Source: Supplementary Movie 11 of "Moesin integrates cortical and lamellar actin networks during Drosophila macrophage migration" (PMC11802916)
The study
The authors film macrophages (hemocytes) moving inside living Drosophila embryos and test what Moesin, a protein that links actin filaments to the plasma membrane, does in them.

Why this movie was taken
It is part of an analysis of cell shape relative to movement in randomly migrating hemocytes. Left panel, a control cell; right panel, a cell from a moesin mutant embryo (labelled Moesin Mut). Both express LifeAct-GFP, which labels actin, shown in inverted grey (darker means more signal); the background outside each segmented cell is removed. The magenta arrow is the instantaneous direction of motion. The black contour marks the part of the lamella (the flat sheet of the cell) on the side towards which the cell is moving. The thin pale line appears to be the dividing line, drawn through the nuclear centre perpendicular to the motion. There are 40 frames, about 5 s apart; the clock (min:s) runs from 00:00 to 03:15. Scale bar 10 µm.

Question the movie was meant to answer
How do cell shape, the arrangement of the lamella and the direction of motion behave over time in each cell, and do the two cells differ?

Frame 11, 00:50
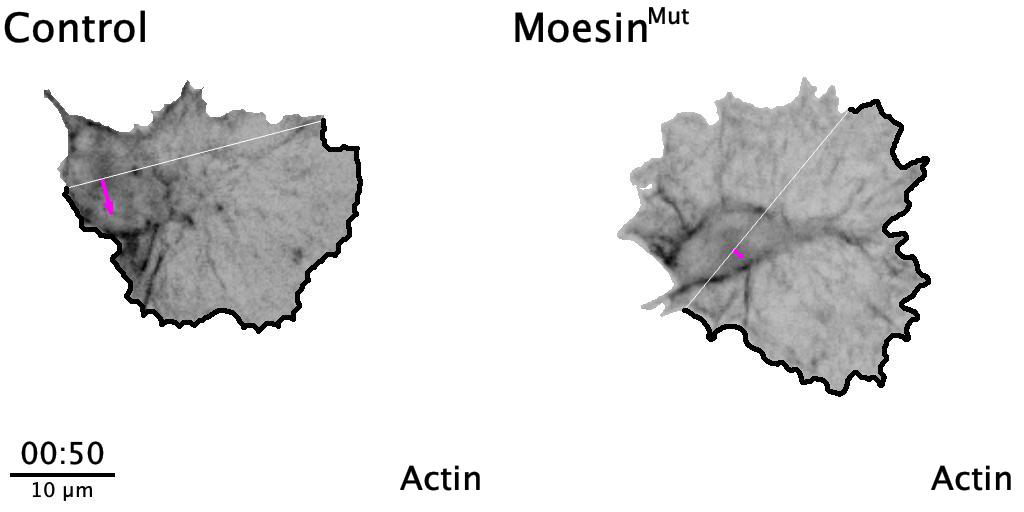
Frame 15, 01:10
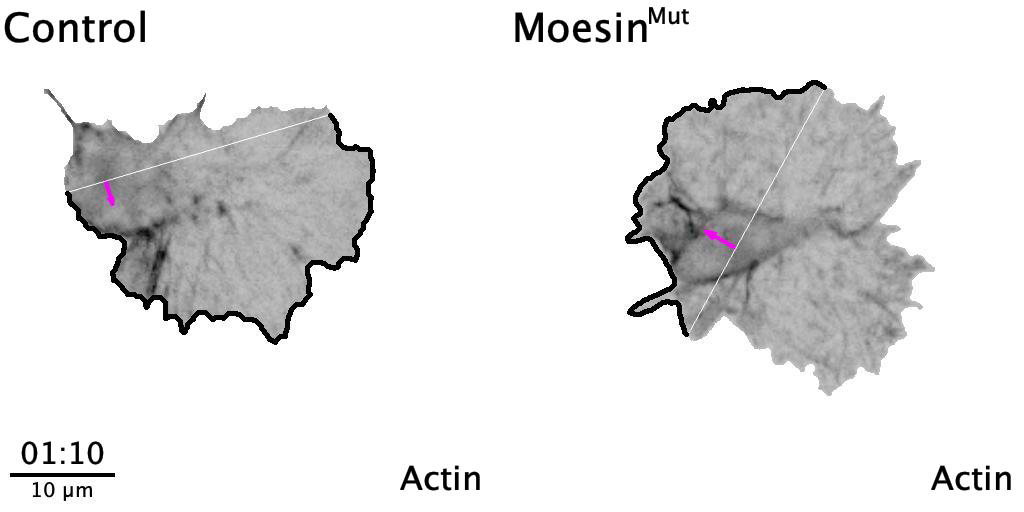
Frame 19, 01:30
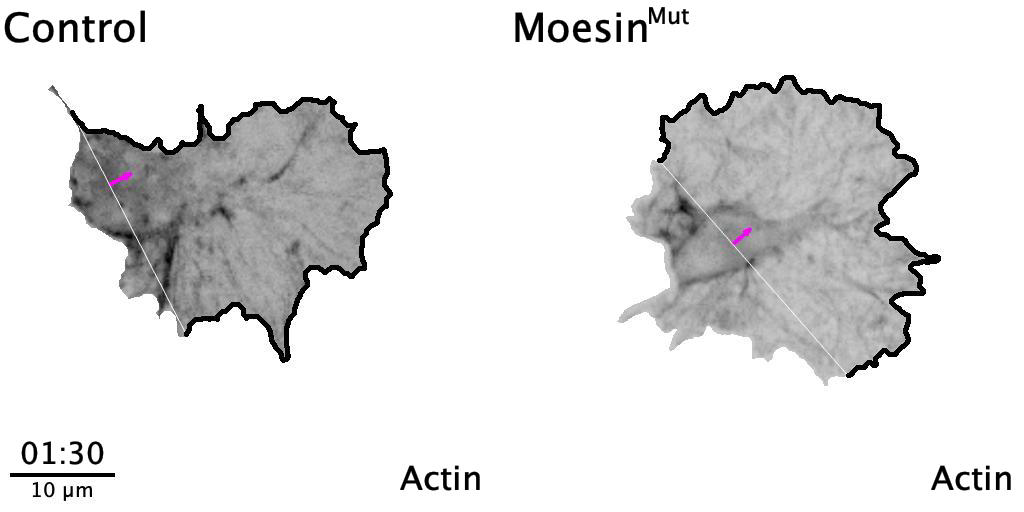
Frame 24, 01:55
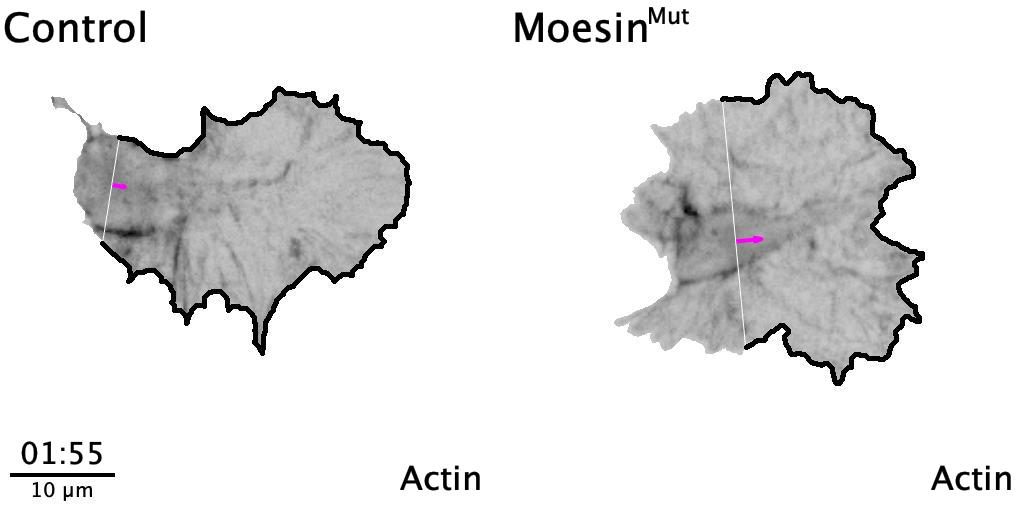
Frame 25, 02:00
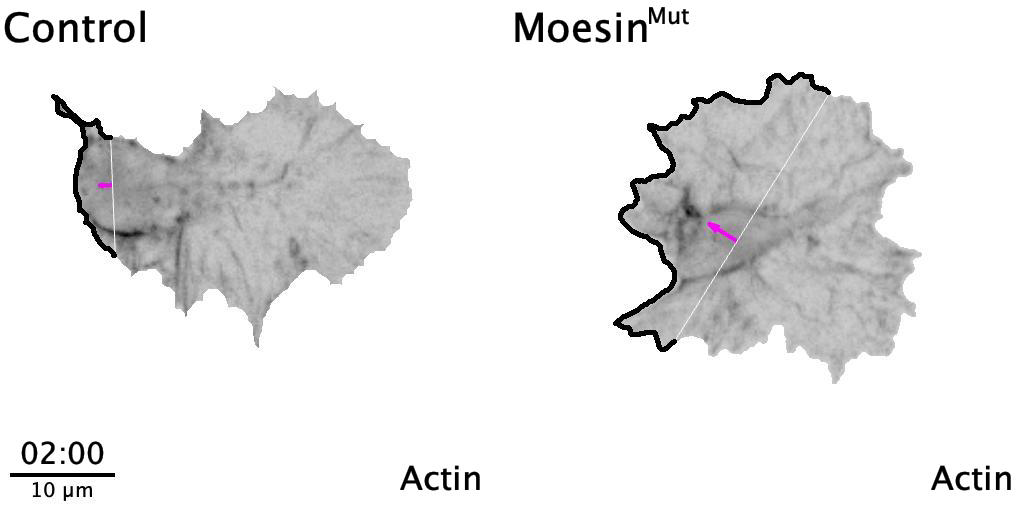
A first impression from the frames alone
An actin focus stays nearly fixed in the lamella while the edge advances past it. Seen: a small dark LifeAct spot is distinct by about 00:40 just inside the edge notch. By eye it holds its position to within about 1 µm until about 02:20. The front meanwhile advances several µm and the notch beside it fills. Late on it looks like a small cluster, and it is not distinct by about 02:30. Known: a passive piece of network flowing at 2-3 µm/min would travel roughly 3-5 µm in that time. Inference: the spot is probably anchored to the substrate (an adhesion or podosome-like clutch site) or continually renewed in place. Its lifetime spans the interval of slow rearward flow noted earlier, and it disappears about when the broad front stalls. The notes followed flow but not this landmark.

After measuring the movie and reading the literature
A fixed actin spot inside a moving lamella
In one filmed fly macrophage, one small actin-rich spot beside a notch in the cell's edge stayed within about 1 µm of the same place for almost two minutes while most of the nearby actin flowed inward at 2-3 µm per minute; what held it there was not tested.

What could not be tested comes first. The file holds no adhesion marker, no neighbouring cells and one plane, so nothing here shows what holds the spot. The available test of a clutch, whether actin flow slows only around it, was ambiguous. The result is one spot in one control cell, with no verified repeat.

Embryonic fly macrophages crawl behind a broad actin sheet whose network streams inward. A passively embedded feature should be carried towards the cell body. This spot largely was not.

The spot is real. It darkens at frames 5-6, about 1 µm inside the edge beside a notch, and stays distinct to frame 29. Contrast is 7-13 noise units, against under 4 early and late. A blind tracker gave a net shift of 0.49 µm over 100 s; the centroid drifts about 0.5 µm/min and stays within 1.1 µm of its median position.

Most of the network around it moves: 2.2-3.0 µm/min at 2-4 µm distance until frame 25, by a method checked with imposed shifts. Passive travel would be 3.7-5 µm, or about 3 µm using only the slower flow directly behind. But some adjacent tiles are as slow as the spot, and a tile containing it moves at 1-2 µm/min. Material may therefore pass through a place that is being renewed.

The edge claim needs trimming. To the right the edge goes from 2.3 to 9.9 µm away, but obliquely outward it stays 1-3.5 µm off. The spot accompanies a held notch.

Flow just behind falls from 3.4 to 0.4 µm/min and recovers to 3.6. That resembles a clutch. Yet flow is equally slow several µm to both sides at that depth, slowing lags the spot, recovery precedes its loss, and the faster lateral estimates have wide intervals. A shifting convergence line fits too. The front's slowdown does coincide with the spot's loss (about 4.0 to 1.3 µm/min), once.

The same tracker found a slow near-edge track in the mutant, so no genotype claim follows. Movie 2, the only usable other movie, had poor measured sensitivity.

Fig. 7 and the text and supplement passages read do not report such spots; Figs 1-6 were not opened. The nearest known result is the same group's persistent Zyxin puncta with slow flow behind them in colliding hemocytes; near-stationary nascent adhesions that brake flow are known in culture. I commit to an anchored or renewed point contact at about 50%. Imaging talin or Zyxin with LifeAct, unmasked, would decide.

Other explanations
1. Contact with another hemocyte (inter-cellular clutch), about 15%. For: notch; Zyxin puncta at hemocyte contacts persist with slow flow behind (PMC4398973). Against: no straight actin fibre, recoil or repulsion seen. Untestable: everything outside the cell is erased.

2. Actin cup on debris, endocytic site or obstacle, about 17%. For: late patchy two-lobed form, stalled notch; such cups occur in these cells (PMC7262594). Against: no clear ring, no carriage to the cell body before frame 29. Debris is not labelled.

3. Passive parking in a slow zone, about 13%. For: flow behind is 0.4-0.7 µm/min in frames 14-22, and some adjacent tiles are as slow as the spot. Against: it was already fixed in frames 6-10 when flow behind and to both sides was about 2.3-3.9, and summed flow behind still predicts about 3 µm.

4. Fold, overlap or another focal plane, about 4%; one plane or projection only.

5. Debris, autofluorescence or display artefact, about 1%: it appears, changes shape and dissolves, outlasts brightness flicker, and no frames repeat.

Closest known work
Nearest: PMC4398973 (opened), same group and cell type. At hemocyte collisions a Zyxin punctum persists and actin flow slows in a corridor behind it; free cells flow at 3.2 µm/min. Same: persistent point near the edge, slow flow behind, later recovery. Differs: partner cell visible, actin fibre, repulsion.

PMC2535565 (opened): cultured cells; nascent adhesions arise in the lamellipodium, stay nearly still and slow flow behind within seconds. Here the slowing lagged. Differs in cell type, dish versus embryo, and paxillin marker.

PMC3744071 (opened): pupal hemocytes need integrin, talin and kindlin to migrate; passages returned do not track actin spots.

PMC7262594 (opened): actin-rich phagocytic cups in embryonic macrophages, a rival identity.

PMC3037472 and PMC3998073 (podosomes) were search hits only, not opened.

Left as new: one measured stationary LifeAct spot in one hemocyte with no collision visible in the masked file.

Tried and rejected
Full passive advection at the surrounding speed: rejected; parking in a slow zone is only weakened. Display flicker or repeated frames: rejected. A flow block confined to the focus: not supported, since slow flow spans both sides and its timing does not match the spot's life. Repeat in Movie 2: inconclusive because of low sensitivity. A first dense correlation run was too slow and was replaced.

